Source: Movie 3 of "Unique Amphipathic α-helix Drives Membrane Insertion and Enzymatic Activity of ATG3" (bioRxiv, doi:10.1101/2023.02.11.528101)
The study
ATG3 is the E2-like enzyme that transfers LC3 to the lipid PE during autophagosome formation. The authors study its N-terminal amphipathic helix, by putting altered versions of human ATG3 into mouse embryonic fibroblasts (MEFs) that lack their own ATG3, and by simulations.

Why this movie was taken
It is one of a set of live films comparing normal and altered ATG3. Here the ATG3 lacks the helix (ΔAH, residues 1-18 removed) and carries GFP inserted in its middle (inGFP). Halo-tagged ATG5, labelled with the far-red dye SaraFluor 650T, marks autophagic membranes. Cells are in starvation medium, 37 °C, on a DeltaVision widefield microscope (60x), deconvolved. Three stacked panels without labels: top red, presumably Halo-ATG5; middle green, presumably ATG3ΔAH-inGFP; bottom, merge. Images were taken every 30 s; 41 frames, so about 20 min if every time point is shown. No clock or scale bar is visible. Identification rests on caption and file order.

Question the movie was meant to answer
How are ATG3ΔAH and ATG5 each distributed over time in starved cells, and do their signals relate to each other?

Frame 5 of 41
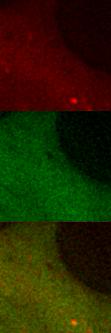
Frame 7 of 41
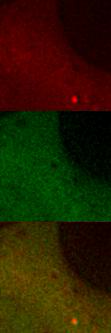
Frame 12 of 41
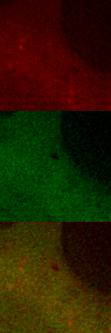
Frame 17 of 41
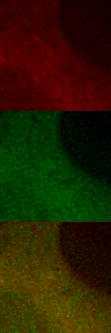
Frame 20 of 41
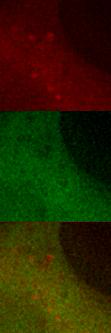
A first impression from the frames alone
Weak ATG3ΔAH enrichment may lag ATG5 and then fade while ATG5 stays high. Seen: by the notes' values, ATG3ΔAH shows no excess while the first site gains ATG5, then reaches 15% and 28% once ATG5 has levelled. At the outer site ATG5 is strong by frame 21, and the ATG3ΔAH speck is measured at 28-50% over frames 23-25. At the long-lived site ATG5 is clear from about frame 28, the speck builds only around frames 32-33, then drops to about 12% near frames 36-38 while ATG5 is bright. Established: ATG3 can bind ATG12 and LC3. Inference: if helix-less ATG3 were held only by ATG12-ATG5, it should follow ATG5 amount. A delayed, temporary excess would better fit a later partner such as LC3 building up, or a contact made only at one stage. The brief episode at frames 13-15 had no speck, perhaps because the site did not last long enough. Three sites are few, the signal is near noise, and a granule or depth change could mimic the delay.

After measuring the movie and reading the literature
Faint ATG3 specks at ATG5; delay unsupported
In one cell, ATG3 without its membrane helix gathers faintly at four of five tracked ATG5 spots, but it shows no consistent delay behind ATG5, and a fade while ATG5 stays bright is convincing at only one of three spots.

The deciding tests cannot be run here: many onset-aligned ΔAH tracks, a GFP-free control, an LC3 channel and contact mutants. What follows concerns one cell in one movie.

ATG3 transfers LC3 to the lipid PE, and its N-terminal helix is thought to bring it to the membrane. The first reader proposed that helix-less ATG3 still arrives at ATG5 sites, but late, and leaves while ATG5 stays, perhaps because LC3 holds it.

The specks exist. In the ATG3 panel, mean green exceeds all 1,000 displaced copies at 4 of 5 ATG5 tracks, with bursts of 28-51% at the outer site and 34-44% at the long-lived site against 6-10% noise. They are intermittent: 15 of 40 bright ATG5 spot-frames exceed z 2, against 1 of 31 in a normal-ATG3 movie, which also argues against bleed-through.

The delay is not supported. Pooled correlation of green with ATG5 peaks at zero lag; single tracks give 0, +1 and -2, so 1 of 3 is positive. Automatic tracking gives 0, -1, -1, +2. Delays of 1-2 min should have been visible in simulation; 30 s could be missed. At the long-lived site ATG5 had not levelled: it dipped and rose again as the speck appeared.

The fade is convincing at 1 of 3 sites: 39% to 14% at constant ATG5, p 0.0075, chosen after the fact; the outer site gives p 0.085 and the first site no clean fade. Counting against a simple 'green follows ATG5' account, strict proportionality is mildly rejected in this movie. It fails as well in Movie 2, 3W and 5W, so an unstable ratio is not special to helix-less ATG3. Focus may add to it but did not explain it.

LC3-PE build-up is a poor cause, because this protein restores neither LC3-II nor LC3 puncta. Weak holding by ATG12 is plausible, since the binding region lies outside the deletion, but it is inferred and untested.

The nearest paper is the published version of the source, PMC10289646, which reports no ΔAH-ATG5 correlation; the preprint plots zero of 104. Faint co-enrichment in one cell sits uneasily with that, and it is the only new element left. A review I opened, PMC10952647, says the E3-like complex helps target ATG3, which makes it unsurprising. The claimed lag is not real at this resolution.

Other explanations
1. Later LC3-PE partner (about 3%). Against: ΔAH restores neither LC3-II nor LC3 puncta (Fig. 1E,F; quantified in Fig. S1E,F); no lag. Non-lipidated LC3 and other ATG8s untested.
2. A lag of about 30 s (about 12%). For: outer track +1. Against: long-lived track -2 and automatic tracks 0, -1, -1, +2. Below the resolving power.
3. Real stage-specific release without a lag (about 10%). For: 1 of 3 sites, p 0.0075. Against: after-the-fact choice; similar ratio instability in 3 of 4 other movies.
4. Pure camera noise (under 2%). Against: 4 of 5 tracks exceed all 1,000 displaced copies in mean.
5. Bleed-through (under 3%). Against: Movie 1, 1 of 31 bright ATG5 spot-frames above z 2. Not fully controlled, as display gains may differ.
6. Focus change. Partial correlation of red width with green, ATG5 removed: -0.34 at the long-lived site, near 0 at the other two. May add to that one fade; cannot be settled without the z data.
7. Autofluorescent granule. Less likely for several centred tracks; no GFP-free control.

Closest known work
Nearest: PMC10289646 (opened at passages; published version of the source). Same movie and proteins; it reports no ΔAH-ATG5 correlation and synchronous 3W and 5W recruitment, without ΔAH timing. Left as new against it: only faint co-enrichment at 4 of 5 tracks in one cell, not a lag.
PMC10952647 (opened at passages; review): E3-like complex facilitates targeting of ATG3-ATG8 to membranes and ATG3 binds ATG12. Makes weak, ATG5-linked enrichment expected; no ΔAH live data seen.
PMC10851258 (opened at passages): ATG3-LC3 docking on WIPI2-ATG12-ATG5-ATG16L1; no ΔAH kinetics in the passages read.
PMC10214526 (opened at passages): LC3-interacting motif in ATG3; no timing at ATG5 sites in those passages.
PMC7337497 and PMC6625982 (opened; searched words gave nothing decisive).
PMC7809043: title and opening only.

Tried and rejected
Merge-panel green was not used: it reads higher at red spots (71% against 39%, frame 24). Focus proxy: no consistent account. Strict proportionality to ATG5: rejected mildly here and strongly in 3W and 5W, so I no longer claim it. No repeated frames in the frame differences; green falls from 63 to about 45 by frame 7 and then stays near 45-55, so local percentages were used. The ATG5 peak reaches 255 at frame 7 and is close to it elsewhere, so high values may be slightly compressed. Random-position specks of at least 34%: 12 in 242,216 pixel-frames.

